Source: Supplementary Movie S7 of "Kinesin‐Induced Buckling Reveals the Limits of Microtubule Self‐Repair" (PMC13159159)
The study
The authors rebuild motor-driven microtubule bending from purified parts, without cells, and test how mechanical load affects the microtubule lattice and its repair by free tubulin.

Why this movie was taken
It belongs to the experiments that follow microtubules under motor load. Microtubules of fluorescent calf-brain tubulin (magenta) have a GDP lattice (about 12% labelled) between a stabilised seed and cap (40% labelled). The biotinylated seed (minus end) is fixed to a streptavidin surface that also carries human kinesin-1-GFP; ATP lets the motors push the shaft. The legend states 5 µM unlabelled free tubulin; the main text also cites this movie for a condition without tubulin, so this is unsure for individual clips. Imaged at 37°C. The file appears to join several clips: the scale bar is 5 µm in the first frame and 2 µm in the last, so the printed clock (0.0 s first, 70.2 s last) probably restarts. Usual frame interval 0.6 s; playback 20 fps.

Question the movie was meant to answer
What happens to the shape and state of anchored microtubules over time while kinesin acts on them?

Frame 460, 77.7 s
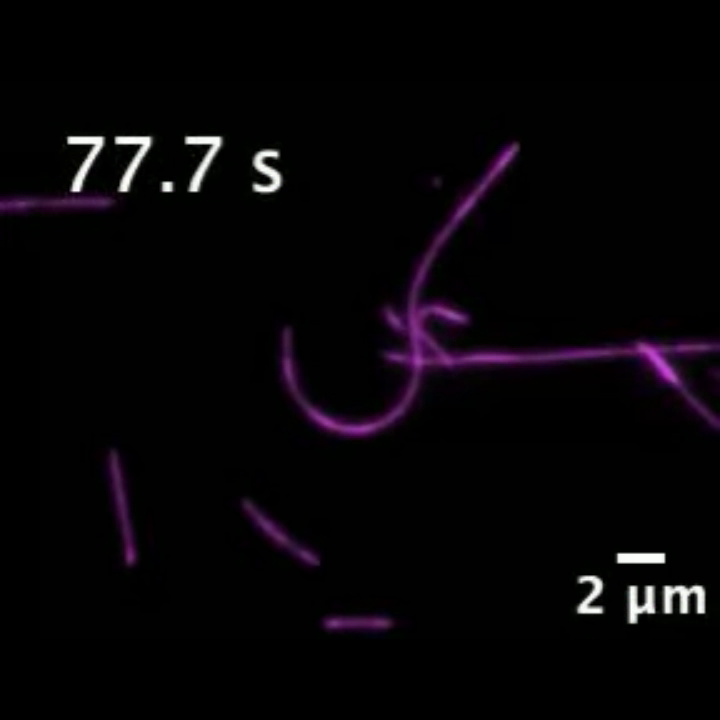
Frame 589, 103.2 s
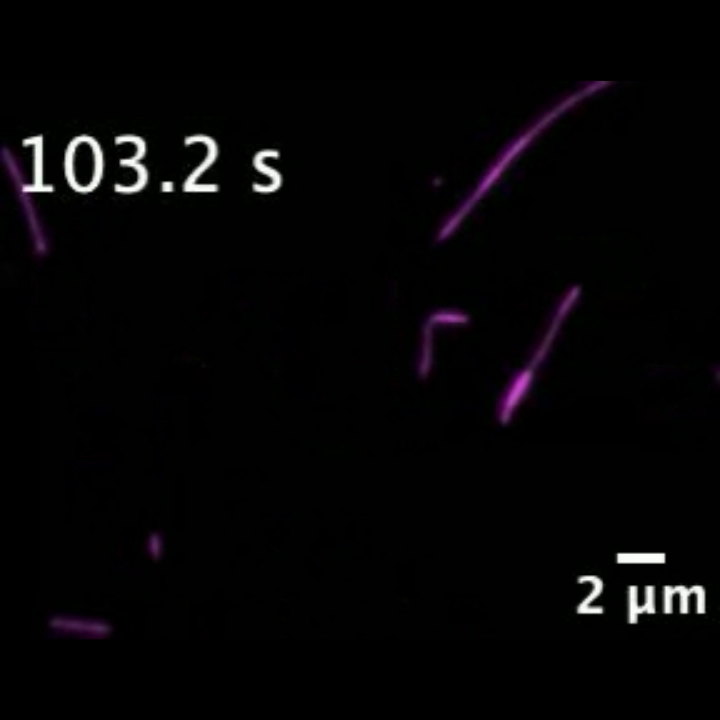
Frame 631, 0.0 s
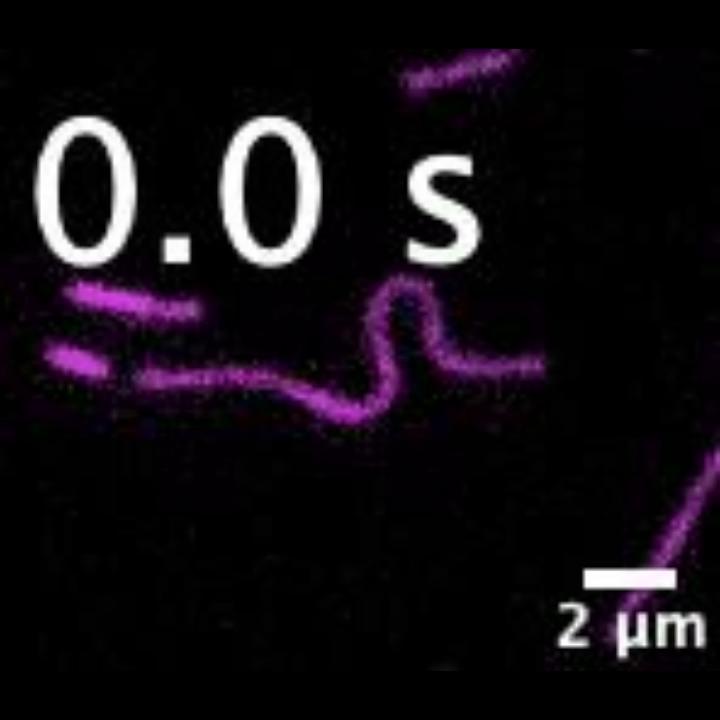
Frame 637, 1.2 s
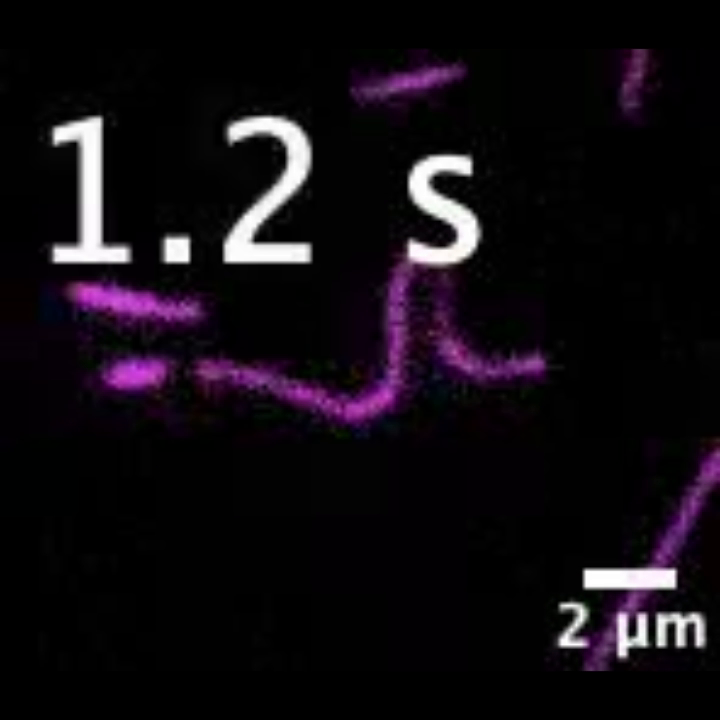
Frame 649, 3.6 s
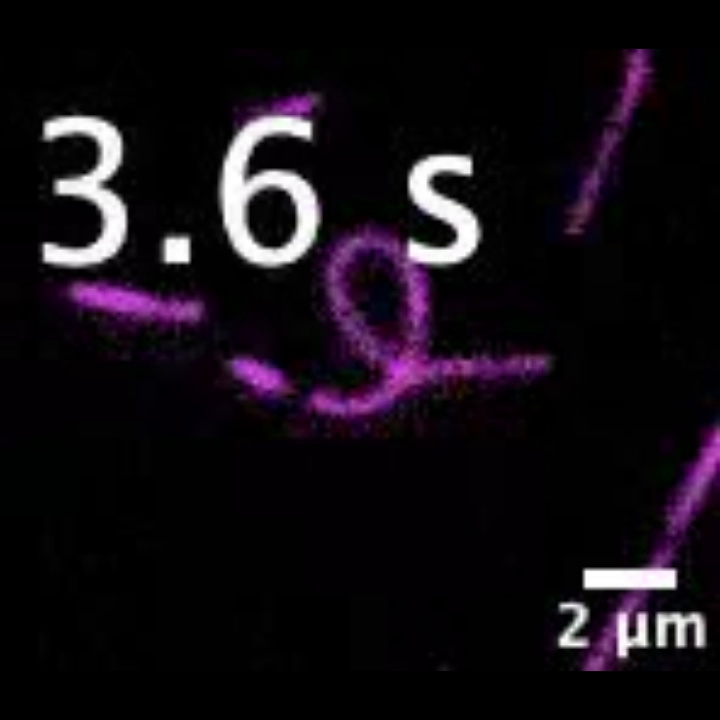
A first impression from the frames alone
Shaft survives while joined to its seed but vanishes within seconds of detaching. Seen: after breakage at about 65 s, the remnant has an uncapped plus end yet stays near 4 µm for almost 40 s. Once its dim part separates from the seed by 105.0 s, that part shrinks from about 2.4 µm (103.2 s) to nothing by 111.3 s. Inference: the new event is exposure of a minus end or loss of the seed, not exposure of the plus end, so shrinkage may start at the new minus end or be triggered by damage at the tear. Bound kinesin or free tubulin may have protected the plus end earlier. This runs against the simple expectation that uncapped GDP plus ends are lost fastest.

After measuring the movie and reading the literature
Broken microtubule stump shrinks, then vanishes once freed
In one event, a broken microtubule stump shortened slowly while joined to its glued-down seed and was gone about six seconds after tearing free, but other pieces show that neither staying attached nor being freed reliably sets how fast a piece is lost.

The claim that release from the seed is what makes a broken shaft vanish did not hold up when more pieces were counted.

The event itself is real, once. In the second clip a looped microtubule breaks and leaves a stump on its anchored seed. The stump can be followed through, separates at 103.6-104.0 s, glides off and is gone by about 110.4 s with the seed unchanged. The quiet period is overstated: total length falls from 5.0 µm at 74 s to 4.4 at 82 s, 4.1 at 94 s and 3.9 at 103 s, so the shaft loses about a third while attached. A noisy integrated signal suggests faster loss began about 2 s before the tear.

I then asked whether attachment sets the rate. Attached stumps: 0.04 µm/s here, 0.07 in Movie S8, but about 0.35 in clip 4 (lifting off the surface may inflate this). Freed pieces: 0.2-0.3 here, about 0.25 for two pieces in clip 1 and 0.26 for a piece torn at both ends, but 0.08 in S8 and none over about 10 s for a filament with a torn minus end and intact cap. The ranges overlap, and in S8 stump and freed piece are alike. The figures agree: shafts anchored at both ends are also lost after a break (Fig 6b, S8).

Nor is an exposed minus end sufficient, as the stable filament shows. Both torn ends can shrink: in the long clip 2 piece, internal marks put the loss at about 0.14 µm/s at the minus end and 0.11 at the plus end. For the freed stump, early frames favour some minus-end loss, but the landmark is lost after about 1 s.

The plain reading is that a 2 µm piece with open ends, losing 0.2-0.3 µm/s, lasts seconds. Why rates differ between pieces is untested. Kinesin gripping is one candidate by analogy (PMC3921467); damaged lattice is another, since the shaft near the seed dimmed by 30%, though exchange for unlabelled tubulin (Fig S4) or lifting would look the same.

The source paper reports breakage and disassembly and shows freed pieces vanishing; loss of broken GDP lattice on kinesin is established (PMC7611741). What remains new is a few per-end rates, with uncertain tubulin conditions.

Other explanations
(1) Detachment or minus-end exposure triggers fast loss (first reader), about 10%. For: at 104.0-105.2 s a bright distal mark stays 11-13 px from the trailing edge while its distance to the leading edge falls 32->24 px; a neighbour glides at about 0.65 µm/s but this leading end advances only about 0.24. Against: the trailing end also advances only 0.43 µm/s, so glide speed is unknown and the mark is lost after 105.2 s; torn minus end without loss (0 of 1); in S8 the freed piece (0.08) and its attached stump (0.07) lose at the same rate; clip 4 stump lost fast while attached; loss here may precede the tear. Partial loss from the minus end of this one piece is not excluded. (2) Damaged, partly open lattice near the seed falls apart, about 30% as a contributor. For: 30% dimming near the later break. Against: exchange for unlabelled tubulin or lifting would also dim it; clip 4 shows shafts fading and returning. The same lifting could inflate the clip 4 stump rate. (3) Lifting out of focus instead of loss, about 5%: steady end-to-end shortening while gliding, seed constant. (4) Passing fragment, about 2%: continuous track. (5) Splice or encoding artefact, below 2%: no jump inside the clip.

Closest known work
Nearest: PMC7611741 (opened, passages): capped GDP microtubules gliding on kinesin-1 disassemble, mostly from the plus end; 20% break within the lattice. Same: broken GDP lattice is lost on motors. Differs: not anchored; no per-end rates for torn pieces in the passages read. PMC3921467 (opened, passages): uncapped GDP microtubules on kinesin shrink slowly in rigor, faster with ATP. Same: motor tethering changes end loss. Differs: no breakage, S. pombe tubulin, 1 µM ATP. PMC13159159 (source, opened): breakage then disassembly. PMC13345139 (only title and abstract opening seen): kinesin-1 damage ending in breakage. Left as new: only per-end rates for a few torn pieces, a measurement detail.

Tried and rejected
Rejected after a further test: 'freed pieces lose lattice several times faster than attached stumps', which I first held on 2 attached and 4 freed pieces; a check added a fast attached stump (clip 4) and a slow freed piece (S8). Raw dimming of 40% cut to 30% after local background subtraction. Maximum-projection kymograph contaminated by seed glare; redone with a seed template. Horizontal filament: automatic path wrong at frame 435 (25.3 µm), replaced by tip tracking; outlier at frame 431 ignored (trailing tip merged with a crossing filament). S8 freed piece used only before it reached the image edge (frame 1521 on). Clip 4 freed piece (bent, later leaves its track) and clip 3 (crossing filaments, too short) not measurable. S13: no breakage in sampled frames. Searches for severed-end behaviour gave no direct match. Not possible here: motor channel, controlled cuts, known tubulin condition per clip.

